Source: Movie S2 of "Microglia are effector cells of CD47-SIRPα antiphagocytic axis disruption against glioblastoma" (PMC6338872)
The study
The authors graft human T387 glioblastoma cells into the brains of immunodeficient NSG mice (no T, B or NK cells) carrying Ccr2-RFP and Cx3cr1-GFP reporters, and test how brain-resident microglia and blood-derived macrophages each respond to an antibody that blocks CD47, a "don't eat me" protein on tumour cells.

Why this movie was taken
It shows the tumour region of a living, anti-CD47 treated mouse, as counterpart to the untreated one. Single-plane confocal time series, probably through a cranial window. Green: microglia (Cx3cr1-GFP); red: macrophages (Ccr2-RFP); blue: blood vessels (AngioSense 680 dye injected into the tail vein). Blue is not tumour cells here; no tumour-cell colour is listed. One panel, with a small overview inset at top right. 200 frames; the printed clock runs from 0 to 1:00:18.50 (about 60 min, about 18 s per frame). Scale bar 70 µm.

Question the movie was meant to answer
Under anti-CD47 treatment, where are macrophages and microglia relative to the vessels and tumour region, and how do they behave over time?

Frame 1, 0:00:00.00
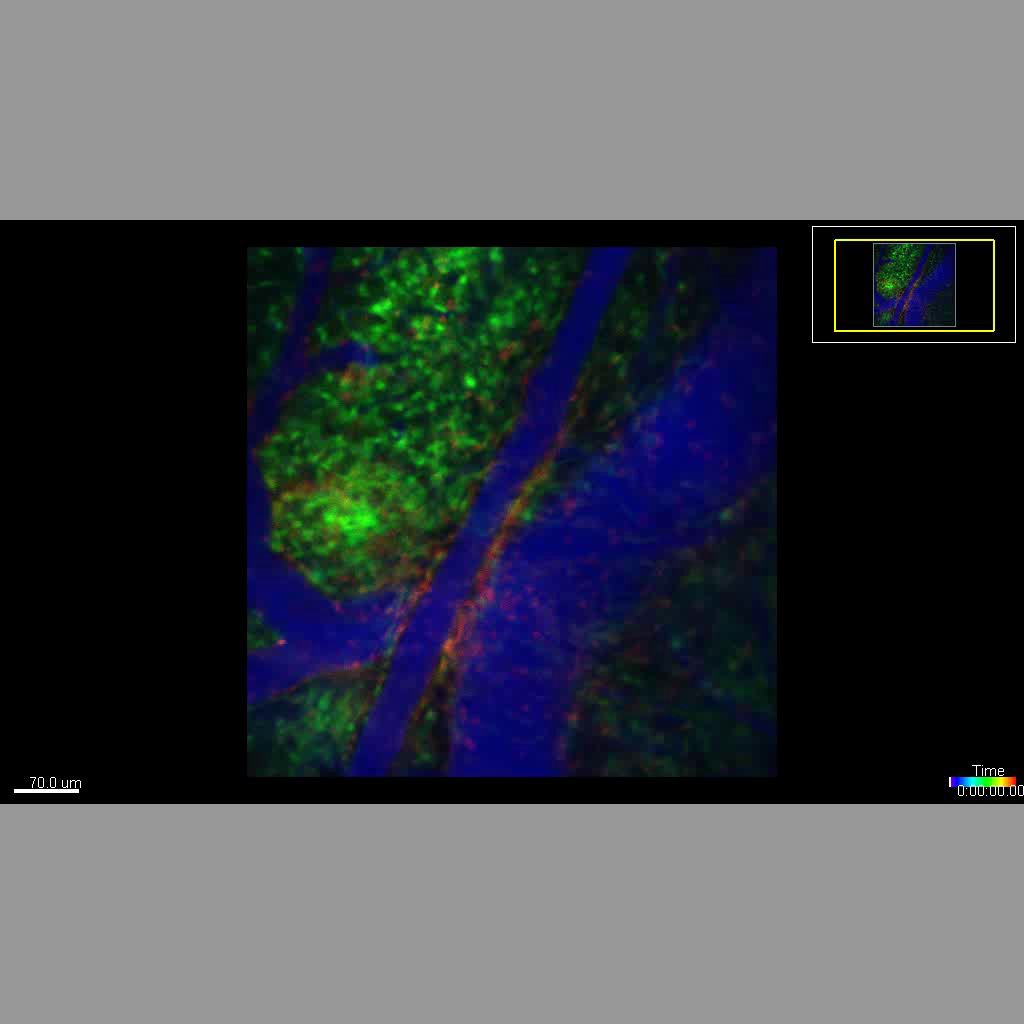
The system is a human glioblastoma graft in a living mouse brain, policed by two kinds of phagocyte. Microglia (Cx3cr1-GFP) live in the brain and normally stand spaced apart, sampling their surroundings with fine processes. Ccr2-RFP cells derive from blood monocytes, which generally follow CCL2, adhere to vessel walls and cross into tissue. Tumour CD47 engages SIRPα on both cell types and restrains engulfment; the antibody removes that brake. With no T, B or NK cells, this movie asks where the phagocytes sit and how they move under treatment, not whether they clear tumour, since tumour cells are unlabelled.

At the start, Cx3cr1-GFP cells crowd the tissue between vessels, far denser than resting microglia, with an especially bright rounded cluster at one end. This is probably infiltrated tumour. Ccr2-RFP cells are scattered within it but concentrate along the straight vessel, lining its walls as a perivascular cuff. Where both reporters coincide there, monocytes may be maturing and gaining Cx3cr1, or two cells may simply overlap. Small Ccr2-RFP spots also dot the broad, probably venous, vessel but are scarce in the straight one, perhaps an artery. They could be monocytes slowed or adherent on the venous wall; one frame cannot show whether they move.

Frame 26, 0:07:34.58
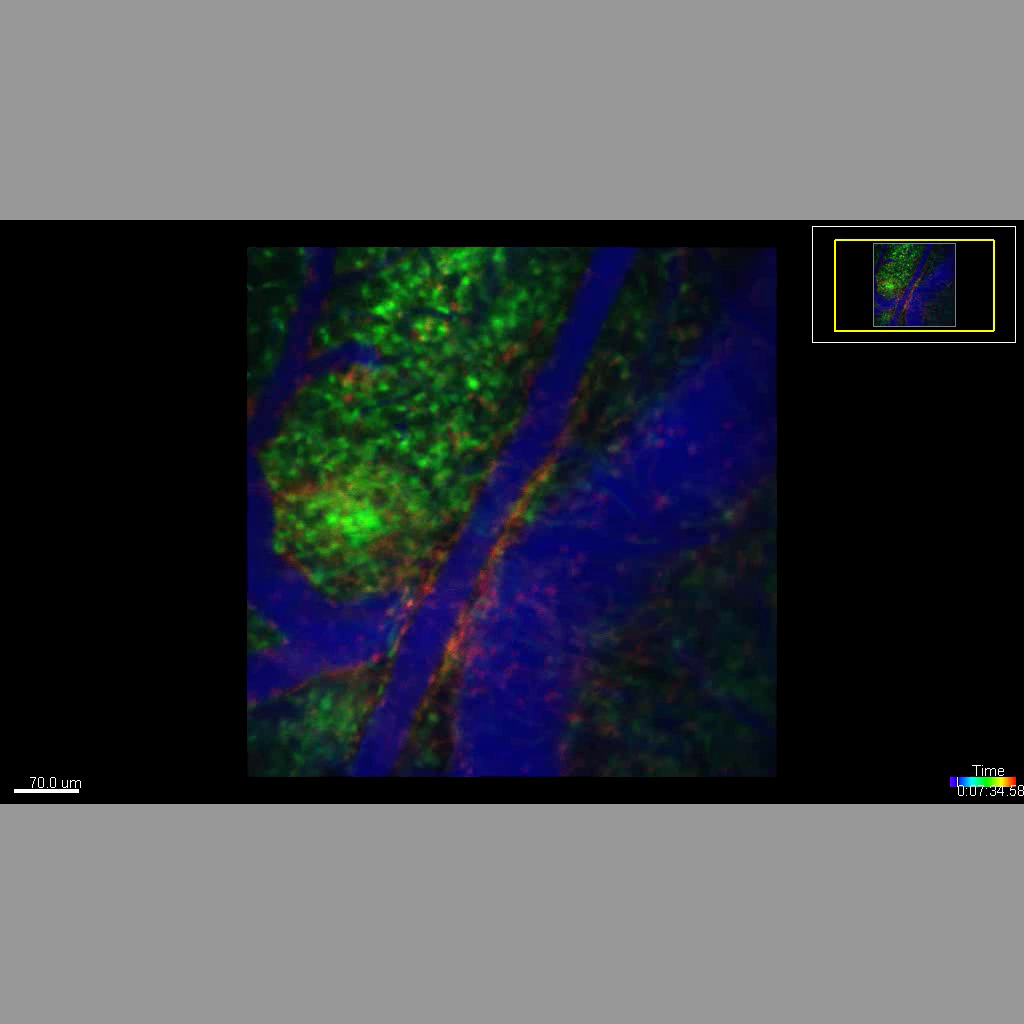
Over these seven and a half minutes the phagocytes split into a settled population in the tissue and a migrating one at the vessels. Cx3cr1-GFP cells hold their ground: the crowded field and the dense cluster keep the same layout, as expected of microglia, which generally move their processes faster than their bodies. Processes are not resolved here, so surveillance could continue unseen.

The cuff of Ccr2-RFP cells also stays along the straight vessel, consistent with macrophages lodged in the perivascular space. Over the broad vessel, however, compact Ccr2-RFP spots creep along its length, the moving ones at about 6 µm per minute and mostly toward its upper arm. Free-flowing cells would smear or vanish within a scan, so many are probably monocytes crawling on endothelium; cells just outside the wall remain possible. After about four minutes, spots also become visible in the narrow vessel bordering the microglial field. I see no clear crossing into tissue.

A small Ccr2-RFP group among the microglia, beside the small upper branch, is present from the first scan and keeps its form. It becomes clearer because Ccr2-RFP signal rises by roughly 10 to 20% in every structure, not because cells gather. Without the untreated movie, none of this can be credited to CD47 blockade.

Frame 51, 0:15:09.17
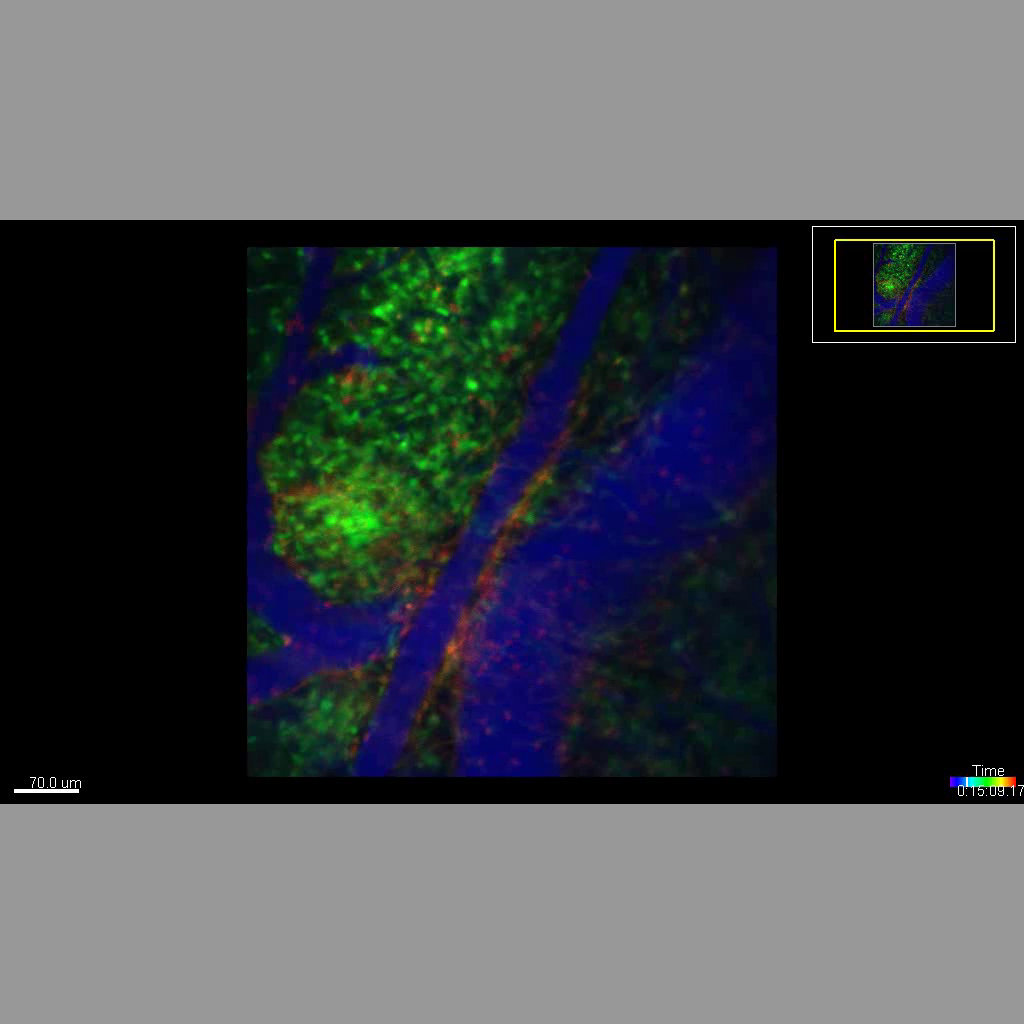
Monocyte traffic continues through a second set of vessels, while the phagocytes already in the tissue stay put. In the narrow vessel bordering the microglial field, Ccr2-RFP spots keep changing position without clearly multiplying, creeping along the wall toward the dense cluster; a spot also stands out in the branch below that cluster, where others creep toward the straight vessel. In the broad vessel, spots continue along the upper arm and become fewer there. Moving spots advance by about 6 µm per minute, all nearly parallel to the walls and in one direction per vessel. That suits monocytes crawling on venous endothelium, probably with the flow, somewhat slower than the 9 to 17 µm per minute of patrolling monocytes in other venules [PMC5742122]. The spots show little Cx3cr1-GFP, as expected of classical Ccr2-high monocytes, which carry less Cx3cr1 than patrolling ones.

The straight vessel's lumen stays nearly free of spots despite its cuff, so those macrophages probably arrived earlier or through neighbouring veins. The cuff and the Cx3cr1-GFP field keep their layout. No spot can be followed across a wall, so monocyte presence here is not yet evidence of recruitment into the tumour region.

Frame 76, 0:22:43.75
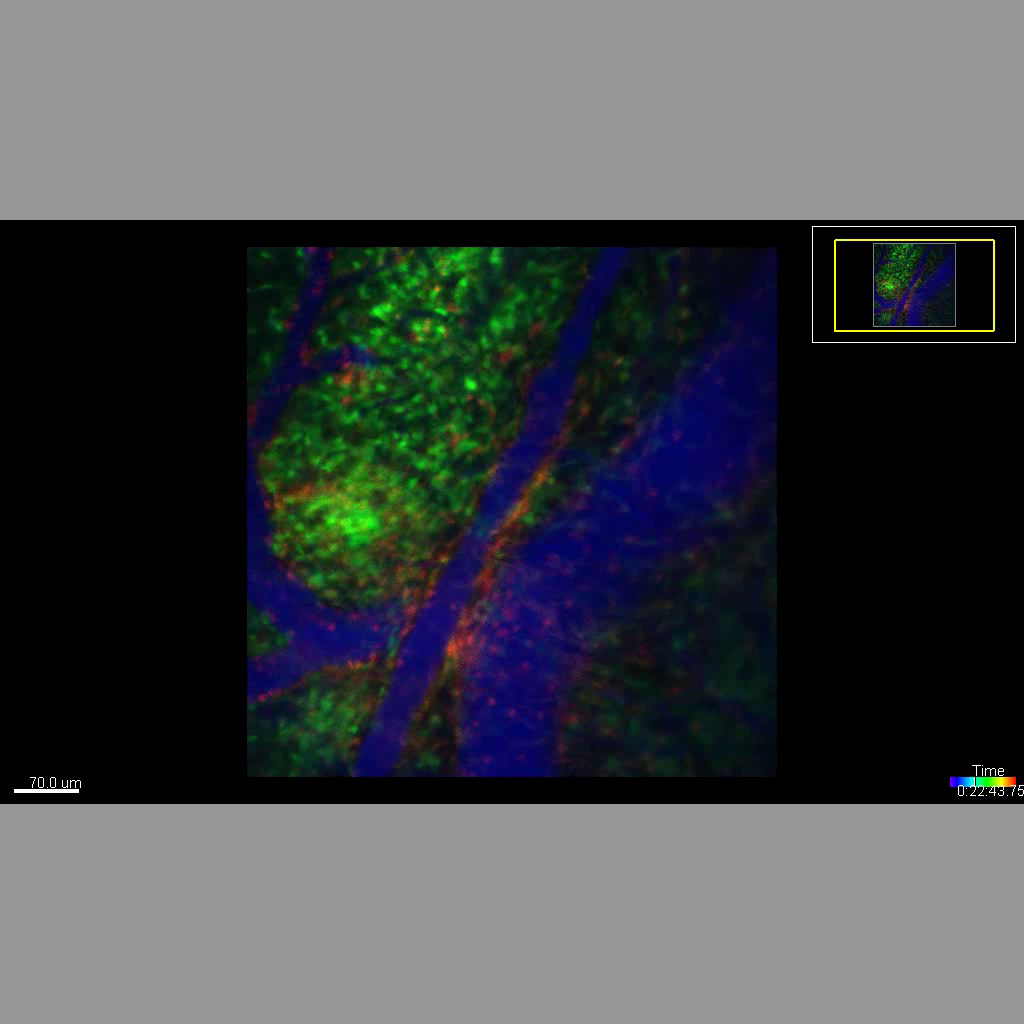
Ccr2-RFP monocytes now favour particular stretches of vessel wall. Along the narrow vessel bordering the microglial field, spots become slightly more numerous in the second half of the interval and by the end sit mostly at its edges and at its junction with the small upper branch; more also line the branch below the dense cluster. Edge positions fit adhesion to endothelium better than free flow, and inflamed venules generally hold monocytes through VCAM-1 and ICAM-1. Moving spots still creep at about 5 µm per minute. In the broad vessel, the upper arm loses most of its spots while the lower part, beside the cuff, keeps many, so retention there is probably local.

The brightest patch of the cuff beside that lower part gains only slightly in Ccr2-RFP. Meanwhile the upper length of the straight vessel appears to narrow steadily by about a third, from roughly 37 to 25 µm, and its dye dims, while its lower length hardly changes. Local constriction is possible, but a drifting plane that cuts nearer the wall would do the same, and would also expose more wall cells and mimic accumulation. Cx3cr1-GFP cells keep their layout, and no Ccr2-RFP cell can be traced into the tissue.

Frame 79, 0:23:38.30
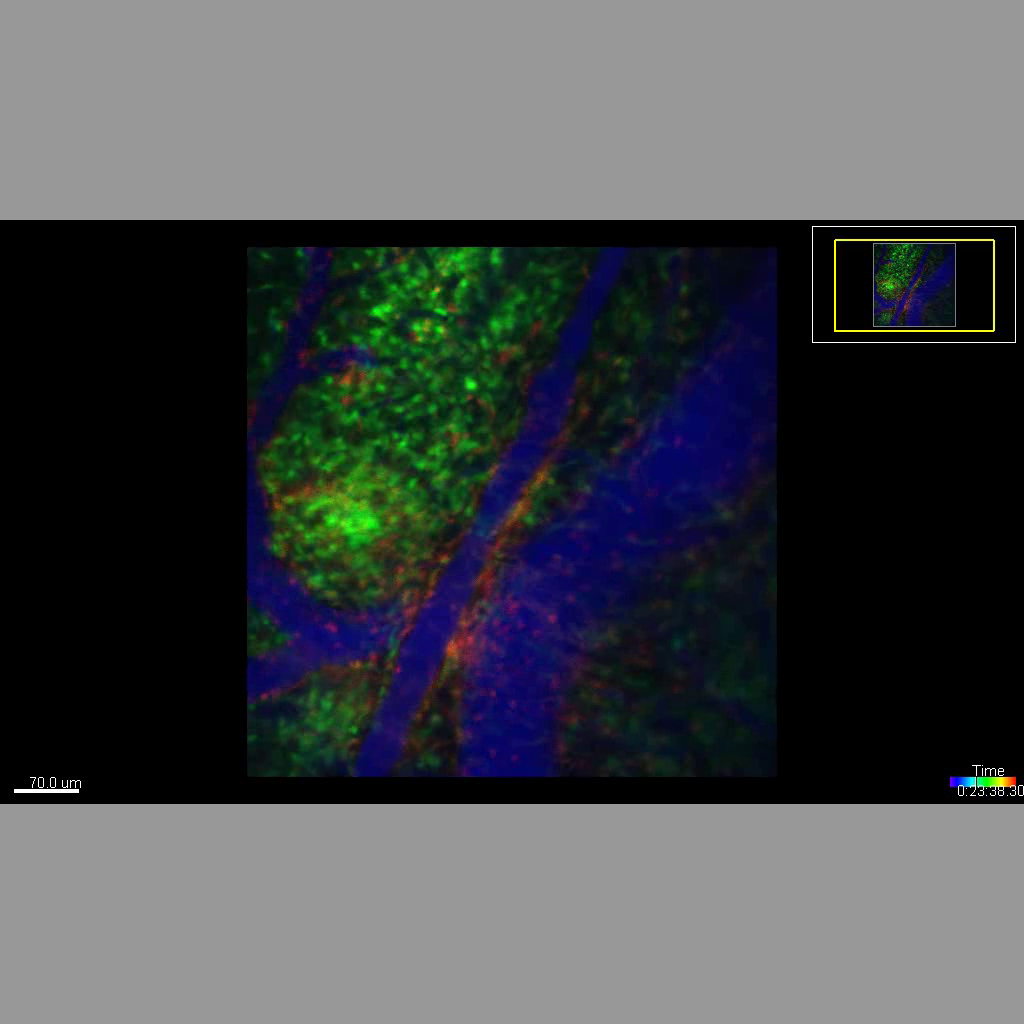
Two kinds of Ccr2-RFP monocyte behaviour coexist over this minute: cells held at vessel edges and cells creeping along the wall. Spots along the narrow vessel's wall beside the dense cluster, and at the edge of the lower branch, largely keep their places, consistent with firm adhesion. In the lower broad vessel about seven in ten spots can be found again from one scan to the next, within a few micrometres. At the 5 µm per minute measured over the preceding minutes, a cell advances only about 1.5 µm per scan, so the pattern drifts slowly instead of being replaced. This is slower than patrolling in other venules, about 9 to 17 µm per minute [PMC5742122], and far slower than flow, so most of these cells are probably crawling on endothelium, with some arriving or detaching between scans.

The cuff, vessel outlines and Cx3cr1-GFP field barely change, so the plane is steady over this minute. Spots still cluster beside the cuff, but none visibly crosses the wall.

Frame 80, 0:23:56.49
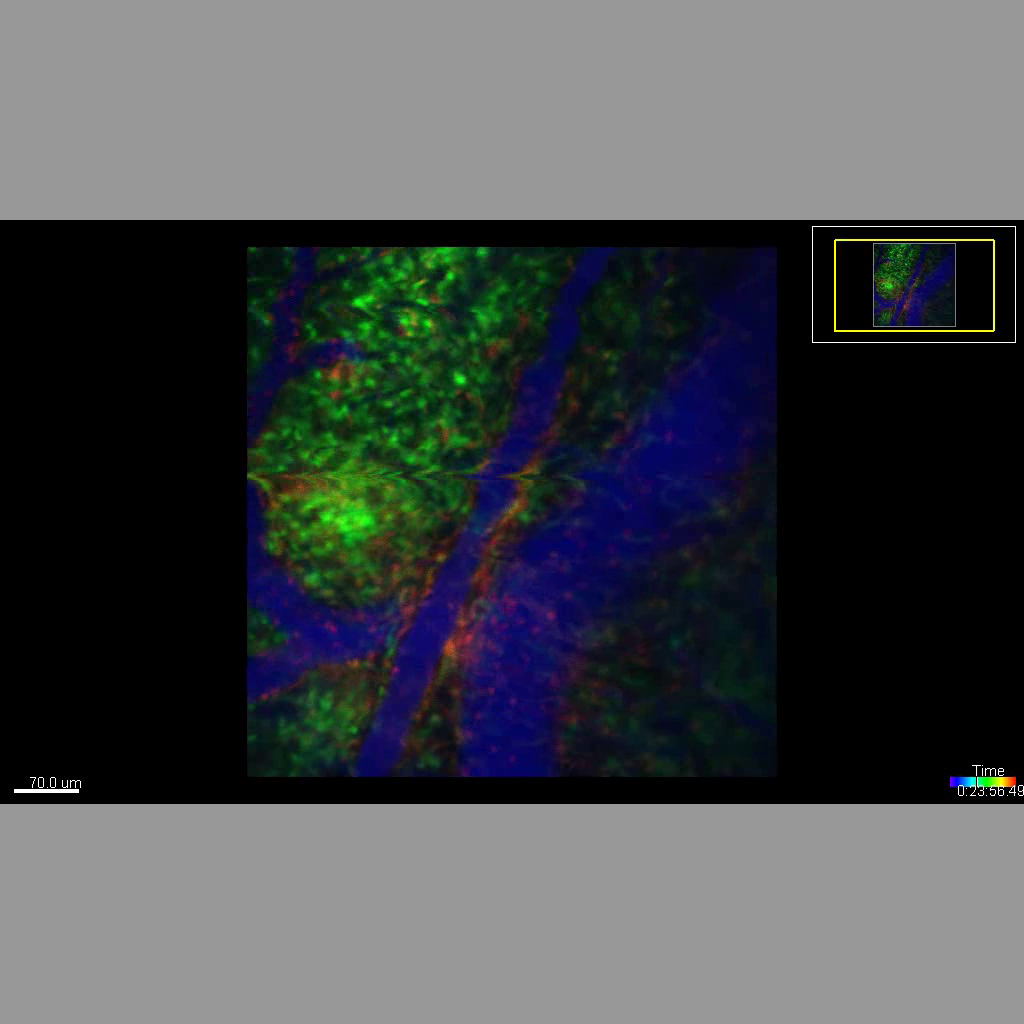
The brain itself moved during this scan, carrying cells and vessels together. In the upper part of the field, microglia, Ccr2-RFP cells, the straight vessel and its cuff are all displaced by roughly 12 to 20 µm in the same direction, while below a sharp break the displacement falls to a few micrometres and then to nothing. Cell migration would not move every structure equally, so this is passive displacement, probably a twitch or shift of the animal. Breathing would more likely recur through the scan. The kink in the straight vessel and the streaked microglia at the break are scan distortion, not vasoconstriction or process extension.

Below the break, the cuff and dense Cx3cr1-GFP cluster are unchanged. Several Ccr2-RFP spots in the lower broad vessel and in the branch below the cluster also reappear at nearly the same positions, consistent with monocytes held on endothelium, or creeping only slightly, for at least 18 s. No crossing into tissue is visible.

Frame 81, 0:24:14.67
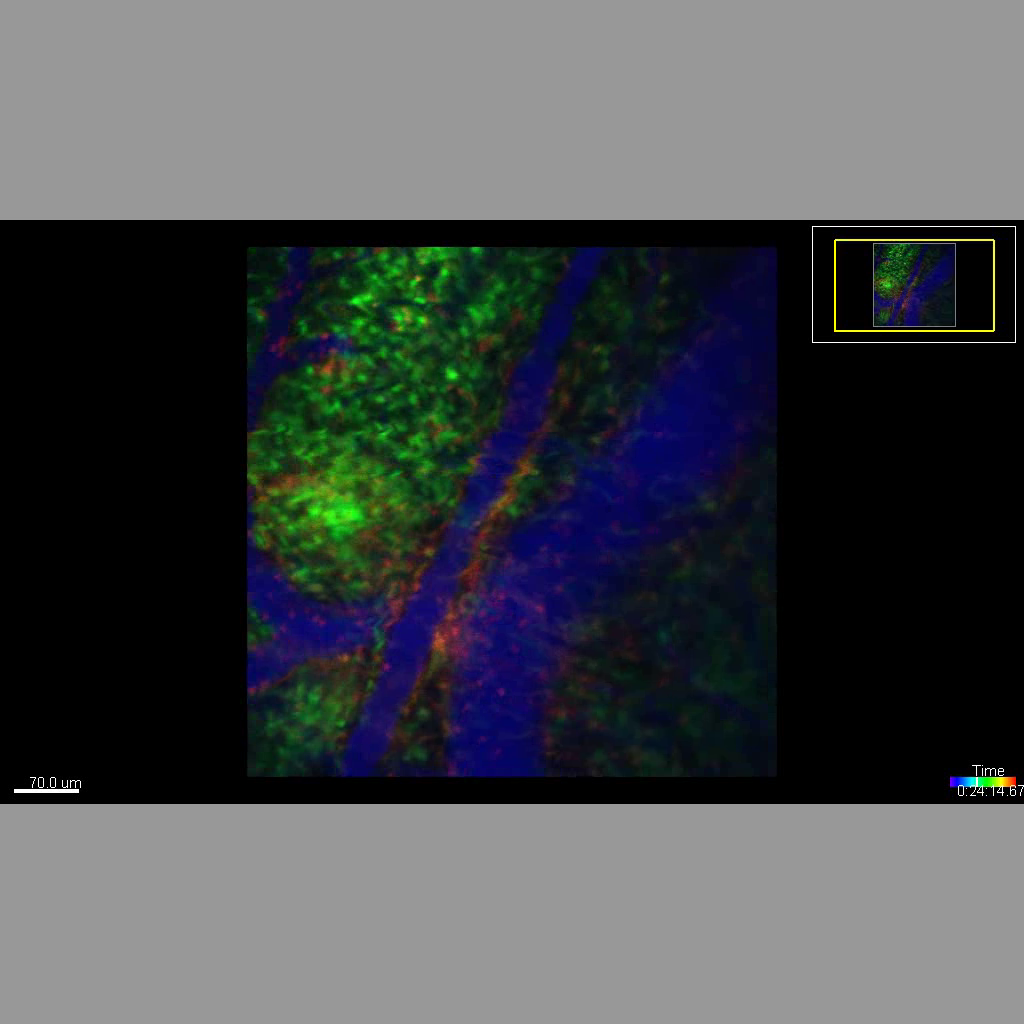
The tissue carrying the tumour region has now shifted as a whole, so the movement was more than a local deformation. The lower region, which had held still, catches up by about 15 µm toward the narrow-vessel side, while the upper tissue adds about 8 µm to the displacement it already had. Microglia, the dense cluster, the cuff and all the vessels now sit about 15 to 25 µm from where they were before the jolt. The sharp break has gone and the straight vessel runs nearly continuous again, with only slight raggedness left at that level. This is passive motion, probably a change in the animal's posture or brain position rather than a vascular response.

Relative to their vessels, the cells barely change. A Ccr2-RFP spot at the straight vessel's wall travels with the wall, as expected of an attached or perivascular cell. Spots still cluster in the broad vessel beside the cuff. Spots in the small upper branch look clearer, but a focus change accompanying the shift could explain that. No phagocyte visibly crosses into tissue.

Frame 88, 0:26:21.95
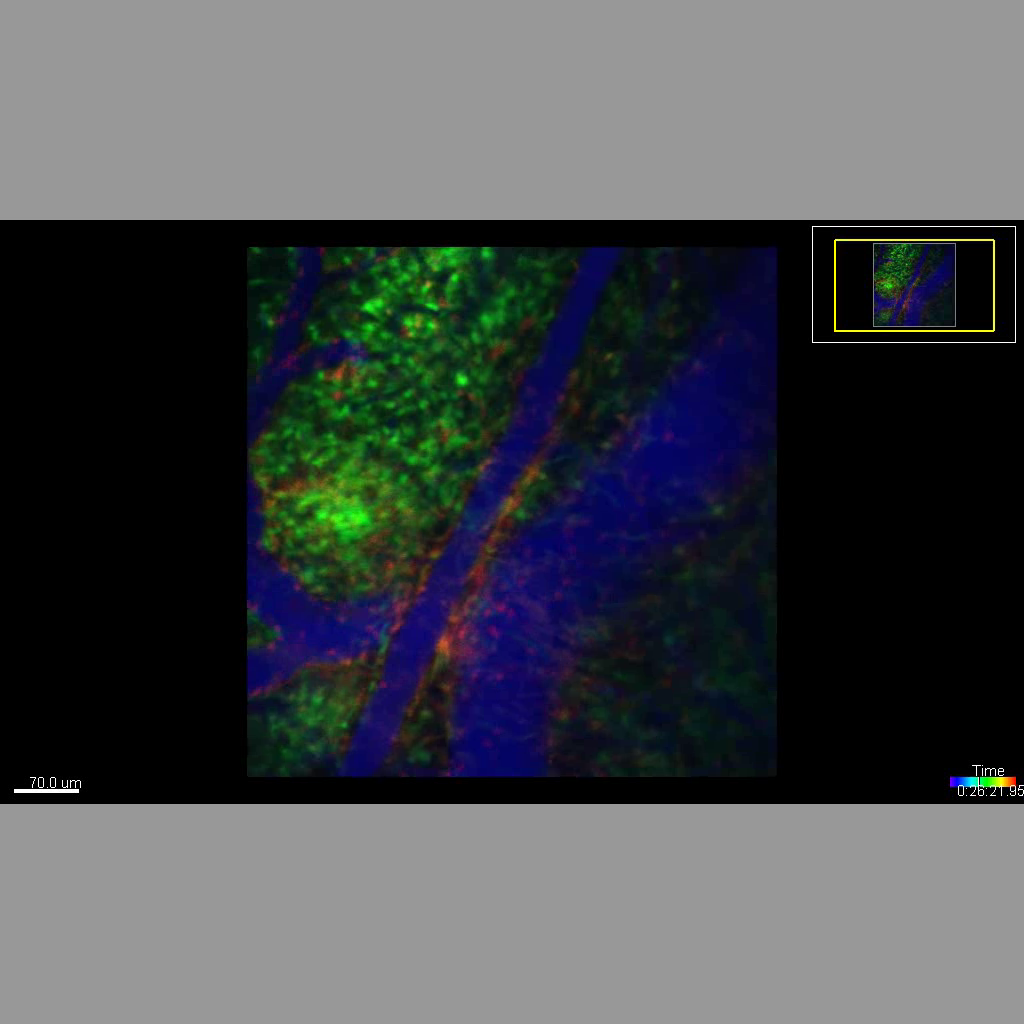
The brain is settling after its jolt, and the cells ride with it. Microglia, vessels and cuff first swing a little farther, to about 20 to 25 µm from their starting positions, with the lower tissue catching up last. Then the whole field returns together by roughly 12 µm, away from the narrow-vessel side, upper and lower parts alike. Such a gradual return is probably viscoelastic recovery or slow drift of the brain, not migration.

That shared motion shows which cells are anchored. The Ccr2-RFP group by the upper branch, present since the first scan, keeps its place among neighbouring Cx3cr1-GFP cells, so these are probably macrophages in tissue or firmly held at a vessel wall, not cells in flow. The brightest part of the cuff and the row of spots along the lower branch's edge also persist. In the broad vessel, spots still gather beside the cuff while their arrangement slowly changes, so creeping or exchange continues alongside retention.

The upper straight vessel, which had seemed to narrow, looks wider again at about 32 µm. A recovery that coincides with the jolt suggests that a change of depth, more than constriction, caused the narrowing. The dense Cx3cr1-GFP cluster keeps its form and no dye leaks visibly. No cell can be followed across a wall.

